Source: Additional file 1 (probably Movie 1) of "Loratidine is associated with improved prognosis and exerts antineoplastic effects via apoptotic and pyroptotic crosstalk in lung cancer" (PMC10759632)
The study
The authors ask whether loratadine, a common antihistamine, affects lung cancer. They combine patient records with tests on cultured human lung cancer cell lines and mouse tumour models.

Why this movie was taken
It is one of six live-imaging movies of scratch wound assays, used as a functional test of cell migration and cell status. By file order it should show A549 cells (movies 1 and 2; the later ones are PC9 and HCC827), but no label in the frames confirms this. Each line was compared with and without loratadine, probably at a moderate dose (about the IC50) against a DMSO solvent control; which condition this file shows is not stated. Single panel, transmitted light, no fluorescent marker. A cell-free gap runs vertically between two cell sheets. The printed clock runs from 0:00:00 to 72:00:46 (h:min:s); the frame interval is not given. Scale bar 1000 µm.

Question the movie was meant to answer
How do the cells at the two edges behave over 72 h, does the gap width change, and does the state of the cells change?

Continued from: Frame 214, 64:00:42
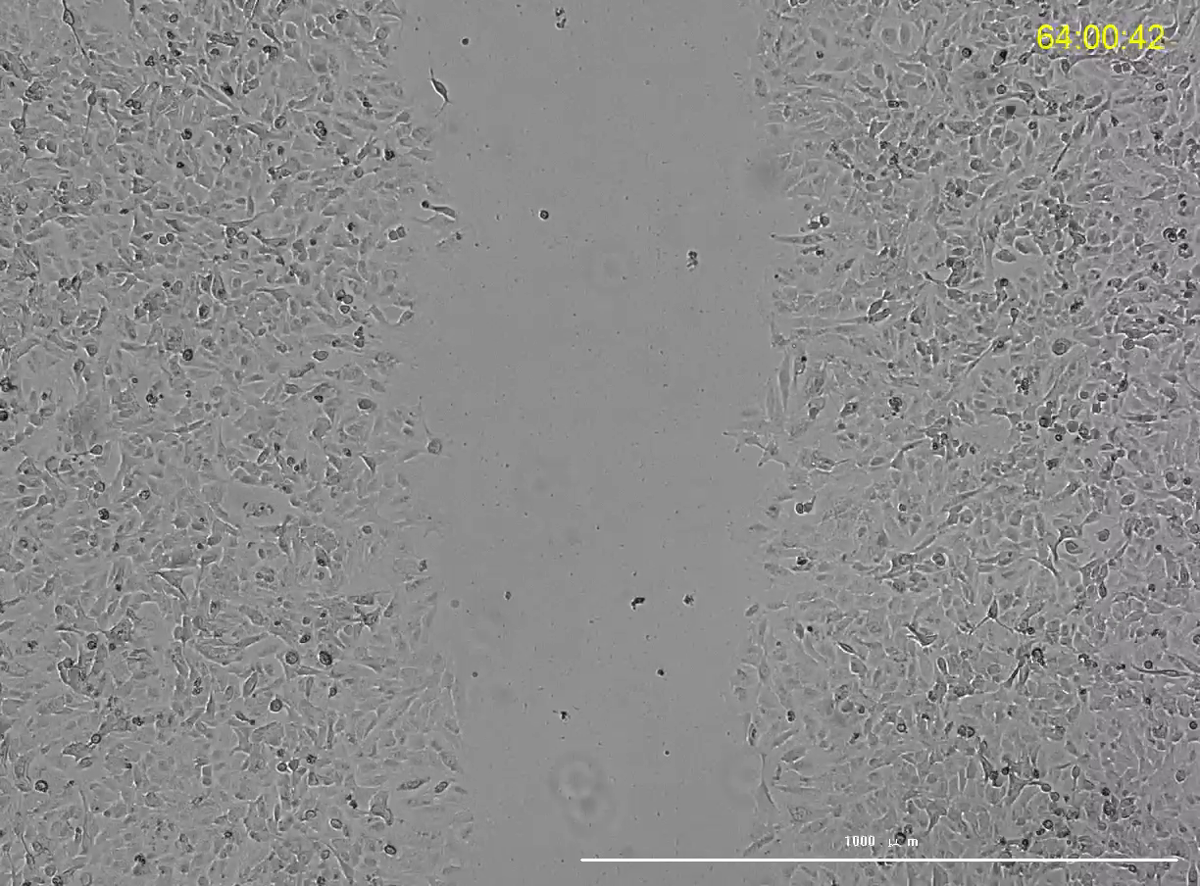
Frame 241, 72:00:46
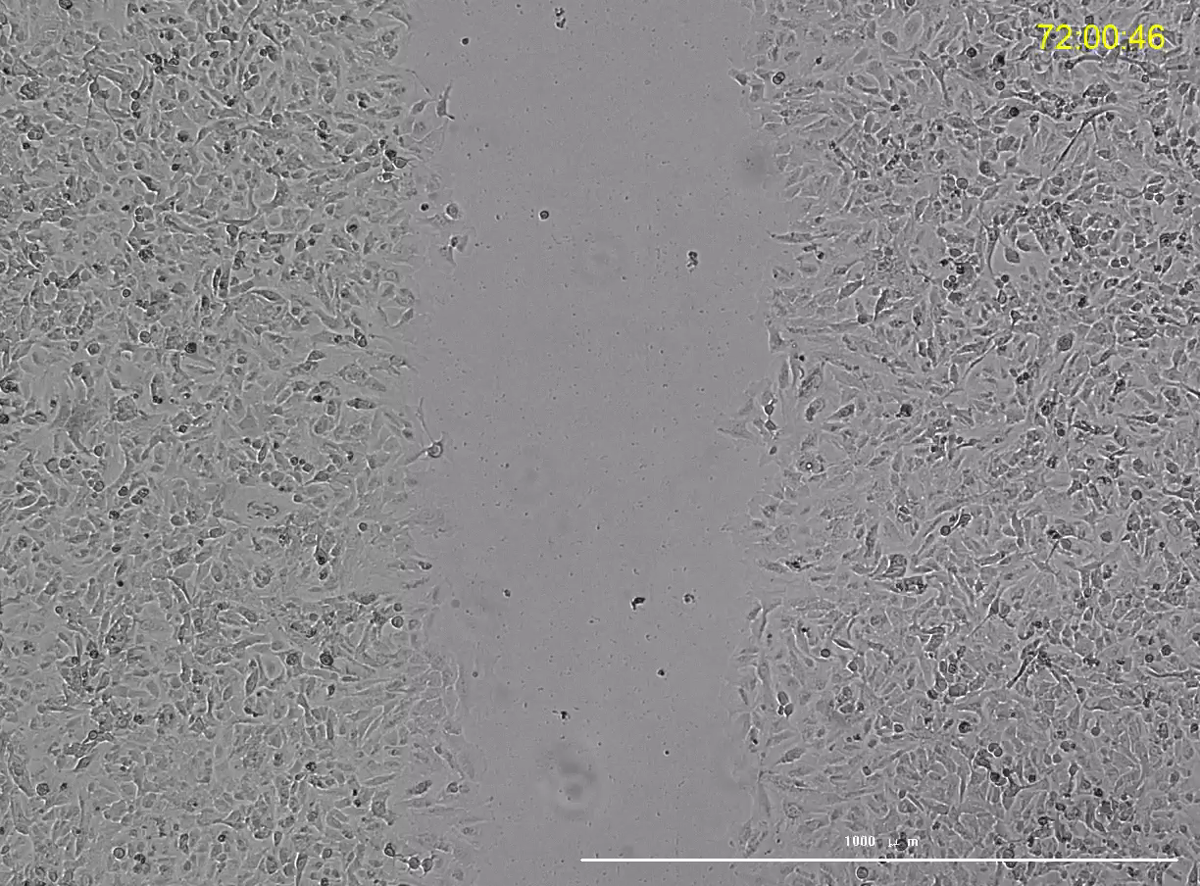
The border cells finish by dividing and changing shape rather than advancing as a coordinated front. The round pairs seen at both margins at 64 h are largely gone from those sites, replaced in places by flat or pointed cells, as expected of daughters that rebuilt adhesions.

Leaders keep dividing. The forked leader appears to split between 66 and 67 h into two cells that re-spread, and another bright-edged pair lies just behind it at 72 h. Opposite, one narrow advanced cell becomes two compact bodies at 69 h, which then spread into small pointed cells, while its neighbour slowly rounds. At another edge site a sphere at 70 h is a pair at 71 h, and one daughter is a pointed cell further out at 72 h. The detached spindle stretches briefly, then by about 69 h forms a forked shape with little net travel, again suggesting competing protrusions.

After 72 h the gap is about 545 µm, almost unchanged since 64 h, so roughly a third has closed. Both sheets remain dense and mostly spread, with scattered round cells persisting. Poor net migration, rather than widespread death, probably limits closure; this movie alone cannot tie that to loratadine.

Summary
Two sheets of probable A549 cells partly reoccupied a scratch by combining individual crawling with proliferation. Over the first hours, rounded border cells spread onto bare substrate, and by 10 h the gap had narrowed from about 790 to 730 µm, the fastest phase. Afterwards leaders kept extending processes, but often stalled, retracted or turned along the wound, and neighbours rarely followed, so the fronts became ragged. This fits weak coupling and short-lived traction, although actin and adhesions were not imaged.

Division continued throughout, including in the leading cells: several rounded, split and re-spread within an hour or two, and a daughter often became the next leader. Sparse patches had largely filled by 30 h. Death appeared scattered.

Averaged along both fronts, the gap is about 675 µm at 24 h, 655 µm at 30 h, 590 µm at 48 h and 545 µm at 72 h. Each front gained about 3 µm per hour to 10 h, about 2 µm per hour to 48 h, and roughly 1 µm per hour after that, almost stopping in the last eight hours.

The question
The movie answers the question partly. It shows clearly that both edges advance and the gap narrows by about a third, from individual border cells and their daughters rather than an intact moving sheet. Cell state changes from sparse sheets with rounded borders (0 h) to denser, mostly attached sheets (30–72 h), with edge divisions from the first hours to 72 h. Cells look darker and more granular at 72 h, but focus and crowding could contribute. Division and migration cannot be separated as causes of closure. The frames carry no treatment label. In the companion movies, the second, fourth and sixth files show darkened, rounding or granular cells, and in the second the gap stays near 650 µm for 72 h beside growing needle-like crystals, perhaps drug. The third and fifth close and stay mostly spread, as here. This file is therefore probably the solvent control, which is an inference from the set.

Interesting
First, leading cells divide at the front: border cells did so at 8–9 h, 29–30 h, 41–42 h, 45 h and 61–62 h. One forked leader's daughter regrew its mother's outline within about an hour. Leadership may therefore not require leaving the cell cycle, and mitotic rounding may interrupt traction only briefly. Retraction fibres are known to guide daughters back into the mother's footprint, a memory that oncogenic Ras weakens (PMC7614879). I am confident about edge division, less about its effect on closure. FUCCI tracking, with and without a division block, would test it.

Second, a few very large, flat cells persist, one at nearly the same interior site from 8 to 72 h. Another very large cell rounded at 36 h, formed three lobes at 37–40 h, and was apparently one flat cell again by 44 h, which suggests failed multipolar cytokinesis as one source of polyploidy. Persistence is fairly certain, the cause is not. DNA content, a nuclear reporter, senescence staining and lysosomal dyes would separate polyploid, senescent and vacuolated cells; cationic amphiphilic antihistamines such as loratadine act on lysosomes in lung cancer cells (PMC4972561).

Third, fine particles become more evident on the bare substrate by 48–72 h. They also increase in the second movie, and more strongly, where many cells look unhealthy. They might be cell debris, vesicles, serum aggregates or, in treated wells, drug precipitate, and could affect adhesion. My confidence is low because focus varies. Cell-free wells, annexin V staining and a medium change would help.

